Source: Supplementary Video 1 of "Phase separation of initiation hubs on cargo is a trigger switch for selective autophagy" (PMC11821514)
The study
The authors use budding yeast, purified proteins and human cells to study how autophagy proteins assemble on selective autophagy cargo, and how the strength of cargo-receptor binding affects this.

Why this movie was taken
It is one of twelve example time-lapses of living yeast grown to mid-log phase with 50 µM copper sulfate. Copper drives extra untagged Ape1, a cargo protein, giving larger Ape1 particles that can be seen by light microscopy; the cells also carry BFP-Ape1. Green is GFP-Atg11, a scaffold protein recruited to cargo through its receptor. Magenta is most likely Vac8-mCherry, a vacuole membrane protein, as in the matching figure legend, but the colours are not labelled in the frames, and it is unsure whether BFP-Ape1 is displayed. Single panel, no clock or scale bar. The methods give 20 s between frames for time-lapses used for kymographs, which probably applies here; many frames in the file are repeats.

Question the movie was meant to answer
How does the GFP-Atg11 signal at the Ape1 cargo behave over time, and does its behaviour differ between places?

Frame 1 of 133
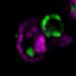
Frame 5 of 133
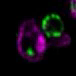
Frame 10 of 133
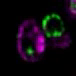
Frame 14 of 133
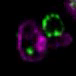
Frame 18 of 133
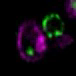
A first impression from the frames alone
Two Atg11 clusters that start about equally strong diverge: the flank keeps its peak while the larger basal focus fades. Seen: in frame 1 the larger basal focus and the vacuole-side flank are both among the strongest parts of the coat. From about frame 63, and clearly by 87-95, the basal focus is much weaker, while the flank stays strong to frame 129. This pair is a cleaner test of place-dependence than the sparse flank, because a dim site can appear to lose a larger fraction simply through background subtraction or display scaling. Inference: Atg11 leaves the base faster or is rebound there less, while something on the vacuole-facing side (Vac8 binding, initiation partners or denser receptor) stabilises it. Known: Vac8 can help recruit Atg11-bound cargo. The cause is not shown, and slow particle tilt could lower the basal signal.

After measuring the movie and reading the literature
One Atg11 cluster fades faster than another
In one yeast cell followed for about a minute, one cluster of the autophagy scaffold Atg11 on a cargo particle lost over half its light while another lost about a quarter; what caused the difference is untested, and the paper already says clusters touching the vacuole are the steadier ones.

What cannot be tested comes first. There is no z-stack, no bleach mark on Ape1, no site-by-site FRAP and no vac8-deletion movie, so the cause of the unequal fading is unknown. What follows rests on one pair of clusters in one cell.

Atg11 coats the large Ape1 particle in patches. The first reader proposed that a basal patch fades while an equally bright vacuole-side flank holds, because the vacuole stabilises the flank. The unequal fading is real. Over 31 distinct images, about one minute at the 2 s stamps printed for this cell, the tracked flank kept 0.76 of its light and the base 0.42. Their decay rates differ almost threefold. Clipping, background offset and in-plane rotation do not account for it.

The wording needs narrowing. The flank also fades and its bright area halves. Since whole-image green falls to 0.62, only the base clearly loses extra. The base did not slip away from frame 63; relative to the flank it first rose, then fell between about file frames 74 and 87, better described by a step than by a line. As the base dimmed, the top brightened and total ring light barely changed. That could be rearrangement or slow tilt.

The evidence on the vacuole is divided. Measured from the ring outward, Vac8 goes with retention in this cell (rho 0.61, p 0.04). Measured only outside the ring it does not (rho 0.28, p 0.22), and the ring appears faintly in the magenta channels, so bleed-through may help the first result. The patch facing the most outside Vac8 fell to 0.53-0.55. In the other two full-cell movies, Vac8-rich sectors retained clearly more in Video 7 (0.85 v 0.55) and hardly more in Video 3 (0.64 v 0.61); neither correlation is significant, and contact pixels are clipped in both. Three small crops, one of this same particle, add nothing.

I favour ordinary cluster turnover plus bleaching (0.45), with vacuole stabilisation (0.3) and tilt (0.2) both open.

The nearest known result is the source paper. It states that vacuole-contact clusters are brighter and more stable, shows kymographs of an immobile contact cluster, and reports loss of high-intensity clusters without Vac8. Vac8 recruitment of Atg11-bound cargo was published earlier. Only the numbers for this one pair are left, so interest is low.

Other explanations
(a) Vacuole/Vac8 contact stabilises clusters on that side: about 0.3, raised after the second check.
For: with Vac8 measured from the ring outward, retention follows Vac8 in the main movie (rho 0.61, circular-shift p 0.04; richest 6 sectors 0.73 v 0.50) and in Video 7 pooled (0.85 v 0.55). Contact spots kept 0.86 in Video 3 and 0.88-0.96 in Video 7. The paper states it generally.
Against: with Vac8 measured only outside the ring, rho is 0.28, p 0.22. The ring itself shows in the magenta channels, so the first definition may include green bleed-through. The cluster facing the most outside Vac8, base-left, kept only 0.53-0.55. Video 3 rho 0.11 (p 0.29), Video 7 rho 0.40 (p 0.12). In Video 3 Vac8-rich sectors at 75-90 deg kept 0.37-0.40 and a low-Vac8 spot kept 0.82. Contact pixels are clipped at 255 in Videos 3 and 7, which can inflate their retention.

(b) Out-of-plane tilt or focal drift: about 0.2.
For: left-right gradient, right wall nearly vanishes (0.12-0.2), centre drifts about 2 px; top gains as base loses.
Against: stable radius, no base broadening, no loss of sharpness.

(c) Display scaling or background subtraction alone: below 0.05.

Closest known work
Nearest: PMC11821514 (opened; source paper). Same: same strain type and the general claim that vacuole-contact Atg11 clusters are more stable than others. Differs: shown by 180 s kymographs, not two-site decay in this cell. What is left as new: only the numbers for one pair in one cell.
PMC8664900 (opened, passages): Vac8 directly recruits Atg11-bound cargo and gathers at contacts; no per-cluster time course in the passages read.
PMC6899017 (opened, passages): Vac8 stably anchors the PAS via Atg13 in bulk autophagy; not clusters on one cargo.
PMC12674472 (opened, passages): authors' commentary; hubs coalesce at the cargo-vacuole contact.

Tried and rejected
Clipping on the particle in Video 1 (none). Background offset alone (gap narrows, stays). Dimmer sites losing a larger fraction (rho 0.17, p 0.46). In-plane rotation (best match at zero shift). Vacuole-outline area as a focus proxy (segmentation broke as magenta dimmed). Video 2 as a replicate (a crop of Video 1, match 0.92-0.96). Videos 6 and 10 (small crops). My first statement that retention does not follow Vac8 in this cell is withdrawn: it depends on how Vac8 is measured (0.28 in a check, 0.61). Not testable here: tilt, local FRAP, vac8 deletion.

